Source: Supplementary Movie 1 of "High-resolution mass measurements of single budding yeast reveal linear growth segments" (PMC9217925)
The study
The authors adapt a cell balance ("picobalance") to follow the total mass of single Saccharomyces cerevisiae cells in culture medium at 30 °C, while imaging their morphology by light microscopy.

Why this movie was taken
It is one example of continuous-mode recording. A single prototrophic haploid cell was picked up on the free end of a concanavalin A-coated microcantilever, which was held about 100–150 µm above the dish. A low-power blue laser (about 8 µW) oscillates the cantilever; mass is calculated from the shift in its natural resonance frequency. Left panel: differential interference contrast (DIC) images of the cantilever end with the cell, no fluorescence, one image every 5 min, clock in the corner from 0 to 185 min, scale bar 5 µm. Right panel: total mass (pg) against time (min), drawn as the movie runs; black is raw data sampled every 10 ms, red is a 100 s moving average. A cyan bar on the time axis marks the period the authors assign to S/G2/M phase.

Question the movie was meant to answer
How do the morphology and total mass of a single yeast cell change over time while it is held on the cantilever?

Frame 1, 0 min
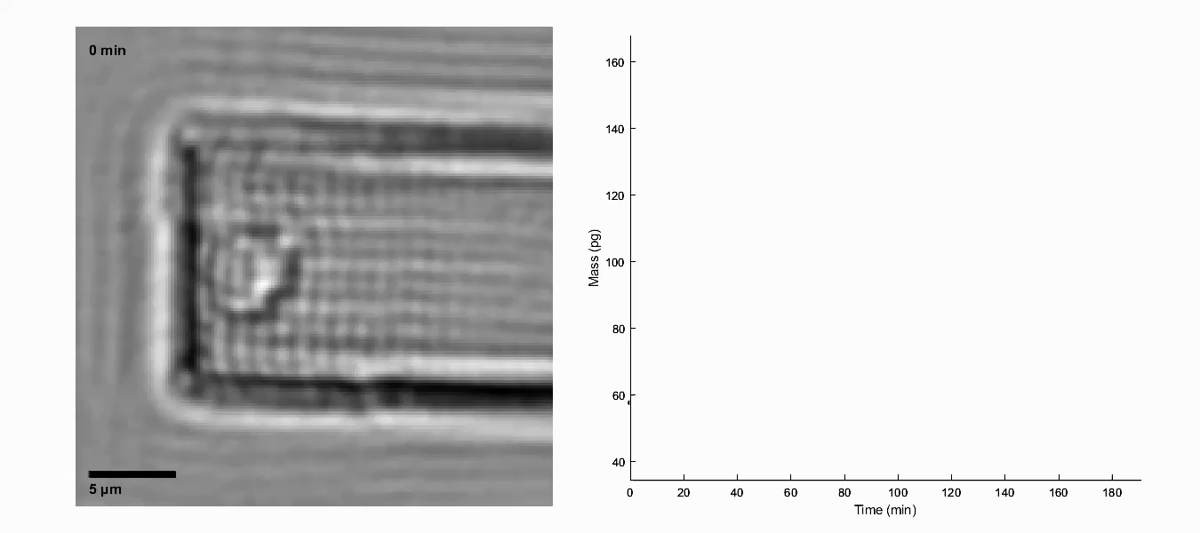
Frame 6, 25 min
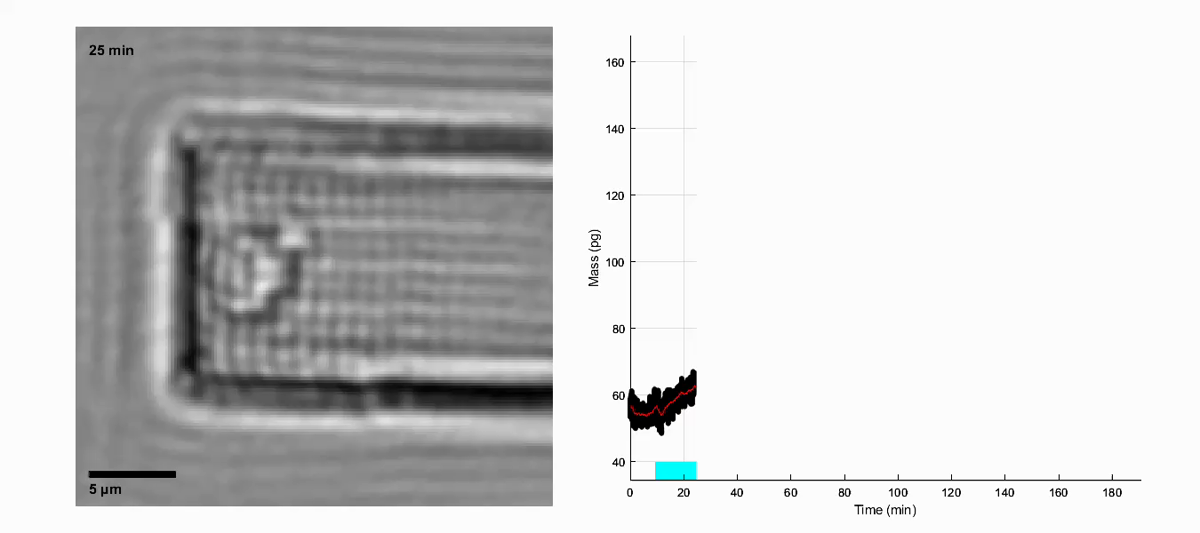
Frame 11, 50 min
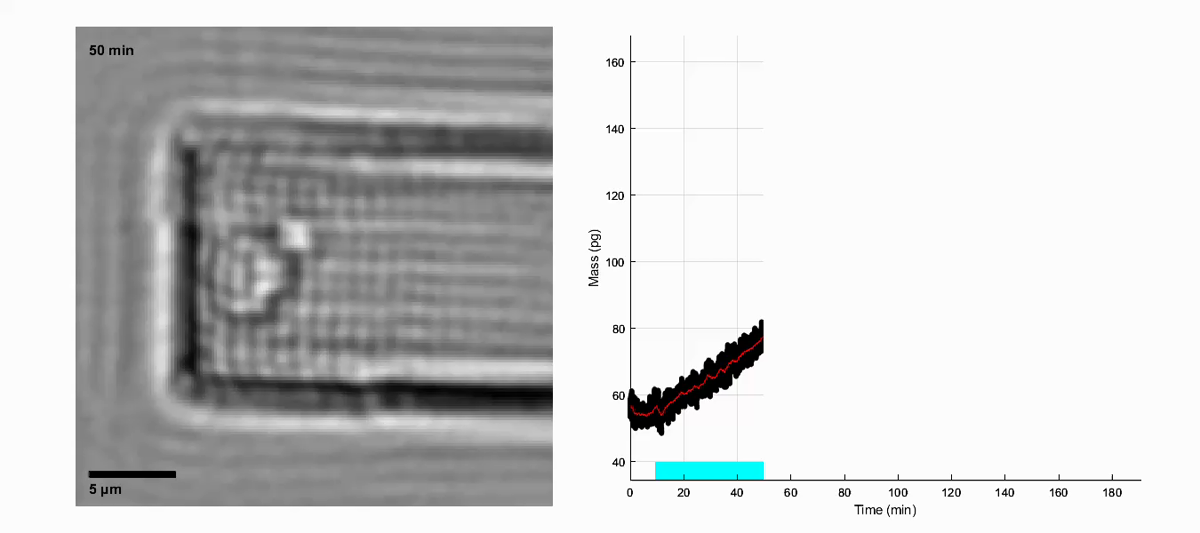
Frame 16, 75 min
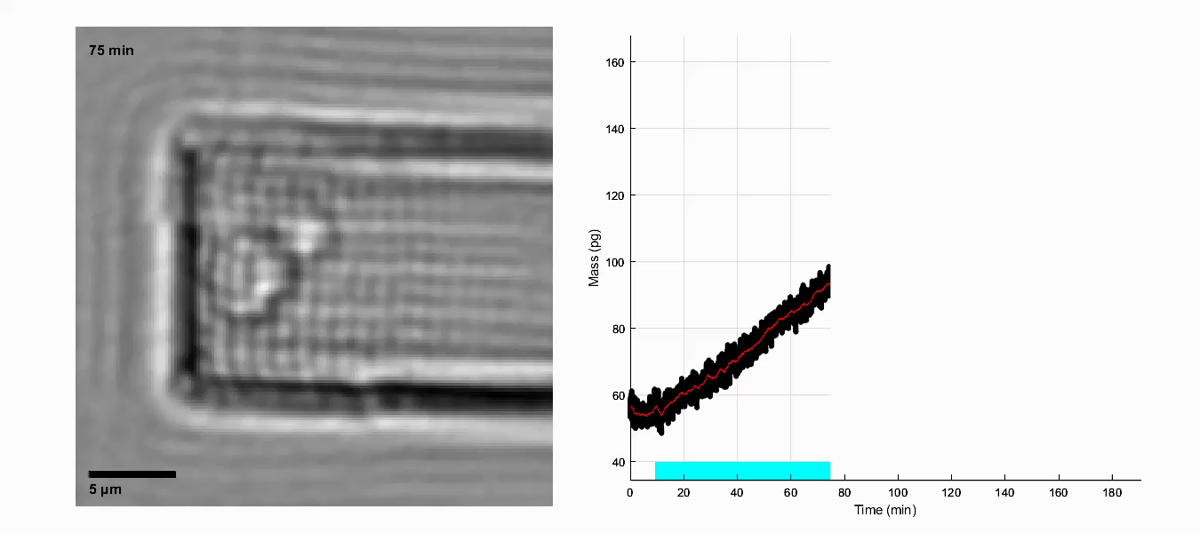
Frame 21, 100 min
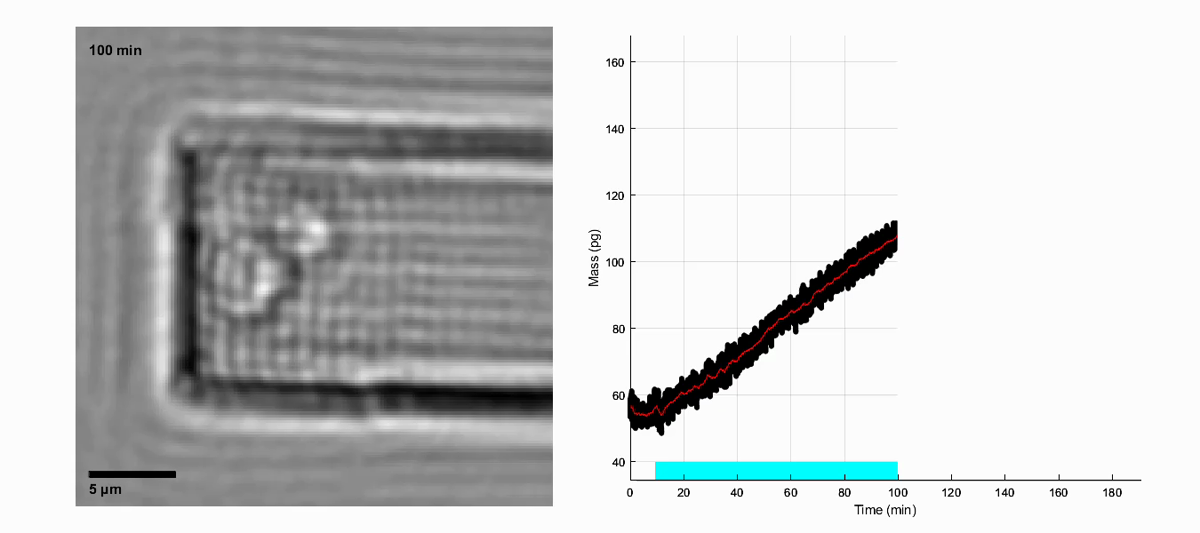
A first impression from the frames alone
Mass rises in near-linear stretches with separate changes of pace, several of them inside one S/G2/M phase. Frames: the averaged mass is flat near 55 pg to about 12 min, then rises at about 0.6 pg/min, perhaps steeper (about 0.75) at 40-55 min. It slows to about 0.3 at 100-120 min, recovers to about 0.6, is flat near 125-128 pg at about 140-158 min, then rises again at 0.6-0.75. Neither one exponential nor one straight line fits. Established: balanced growth of a culture is exponential on average, but a single cell can depart from this. Inference: net synthesis may switch between set rates at cell-cycle transitions, rather than scaling with mass. Some bends do not match the single S/G2/M boundary marked by the authors, so a finer controller is possible. The 40-55 min step is the weakest and could be noise.

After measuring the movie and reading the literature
Yeast mass rises at changing rates
One yeast cell weighed for three hours gains mass at a rate that changes several times, as the source paper already announces in its title, and this trace alone cannot tell abrupt rate switches from smooth waves.

What could not be tested comes first. Whether growth switches between set rates at cell-cycle steps needs cycle markers and raw data, and the movie has neither. It shows one cell.

That cell, held on a tiny weighing beam, grew from about 55 to 145 pg in 185 min, at an uneven pace. Read from the averaged curve, it was nearly flat until 12 min, gained 0.53 pg/min until 42 min, 0.78 until 54, 0.60 until 96 and 0.34 until 128, sped up, dipped at 148-155 min, then resumed at 0.6 to 0.8. The first reader's numbers are right.

The bends exceed noise across the marked budding period: a line and an exponential fit badly with correlated noise allowed, and simulated straight growth did not gain as much from extra breaks. A bare beam and a non-growing cell drift by only 1-3 pg. The short rise at 40-55 min does not clear the noise test alone, although the paper puts a knot near 49 min in what is probably this cell.

Do rates switch, or vary smoothly? I simulated both. The observed difference sits in the 20% tail of smooth growth and the 15% tail of segmented growth, so this trace cannot decide. In the other movies the evidence is mixed. Segments win in Movie 3 and in Movie 6, where a strong laser stops growth; Movie 2 ties, and after 76 min it needs no bends at all. Bends beat noise in 3 of 4 windows from three movies, marginally in Movie 3.

The late plateau may be partly mechanical. Between 135 and 140 min the daughter jumps about 0.4 um and changes focus, the largest image change in the movie. Its position along the beam accounts for only 1.5 pg, and the trace rises in that interval, which counts against a simple position effect. Looser attachment is untested; the authors report mass loss when daughters partly detach. A real pause around division is equally possible. Correcting for bud position raises the positive rates by roughly 10-40% and keeps each rise and fall between neighbours, though not the full ranking.

None of this is new. The paper's title states linear segments. Fig. 2a plots this trace; Figs. 4 and 5 and Supplementary Figs. 3 and 7 show fits and a model, over 19 cells, and its Discussion asks how segments are regulated. A later study finds waves of biosynthesis and cites picobalance growth as matching. What remains is a criticism of method: the fits were compared with a line and an exponential by R2, which favours the more flexible model (inference).

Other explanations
(1) Smooth waves in net synthesis: about 45% as the form. For: this trace undecided, Movie 2 ties (1.0 and 1.6), biosynthesis waves in print. Against: segments win clearly in Movie 3 (-10.4) and Movie 6 (-13.2); the first has a steep step at 58-62 min, the second a growth arrest, and polynomials are poor at sharp steps. 
(2) Drift or correlated noise alone: about 5% for the whole record; about 40% for the 40-55 min step. The paper's own knot near 49 min in what is probably this cell is against that. 
(3) Daughter moving on the beam, contributing to the 140-158 min plateau: about 50%. For: the bud centre jumps about 7 px (0.4 um) between 135 and 140 min, with the largest frame difference (4.4, others 1.1-2.5) and a new focus pattern. Against: computed in-plane loss is only about 1.5 pg, against roughly 9 pg missing, and the trace rises between 135 and 140. Loose coupling is untested. 
(4) Water or density change rather than synthesis: open; total mass cannot separate them. 
(5) Laser damage: about 5%; growth resumes at 0.6-0.85 pg/min, unlike Movie 6.

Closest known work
Nearest: PMC9217925 (the source, opened): same trace, same claim, same regulation question; nothing biological is left as new. PMC9970877 (opened, passages): budding yeast protein synthesis peaks twice per cycle, lipid and polysaccharide once; model selection favours oscillating over linear rates; it says a picobalance study (ref. 60, by description this source) saw non-monotonic S/G2/M growth with a similar pattern. Differs: component rates and smooth waves. PMC1444923 (opened, passages): fission yeast length with rate change points; says the evidence does not settle bilinear against exponential. Differs in species, measure, and in using a smooth bilinear model with formal selection criteria. PMC8221806 (abstract only): fission yeast density varies through the cycle; bears on the water rival.

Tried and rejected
Line, exponential and line plus red noise: rejected for 10-140 min, not for the noise null in 10-100 min, and a line suffices in Movie 2 after 76 min. In-plane bud movement as cause of all bends: rejected. My earlier wording that the correction keeps the full order of rates was wrong: it keeps neighbouring rises and falls only. Segments against smooth: undecided here with both simulated truths. Untested: raw 10 ms data, bead of constant mass, cycle markers in this cell. Data are the plotted 100 s average thinned to 1.7 min, so kinks under about 3 min are invisible. Bud volume not measured because of fringes and defocus. Searches for older budding yeast rate-change papers found none closer.

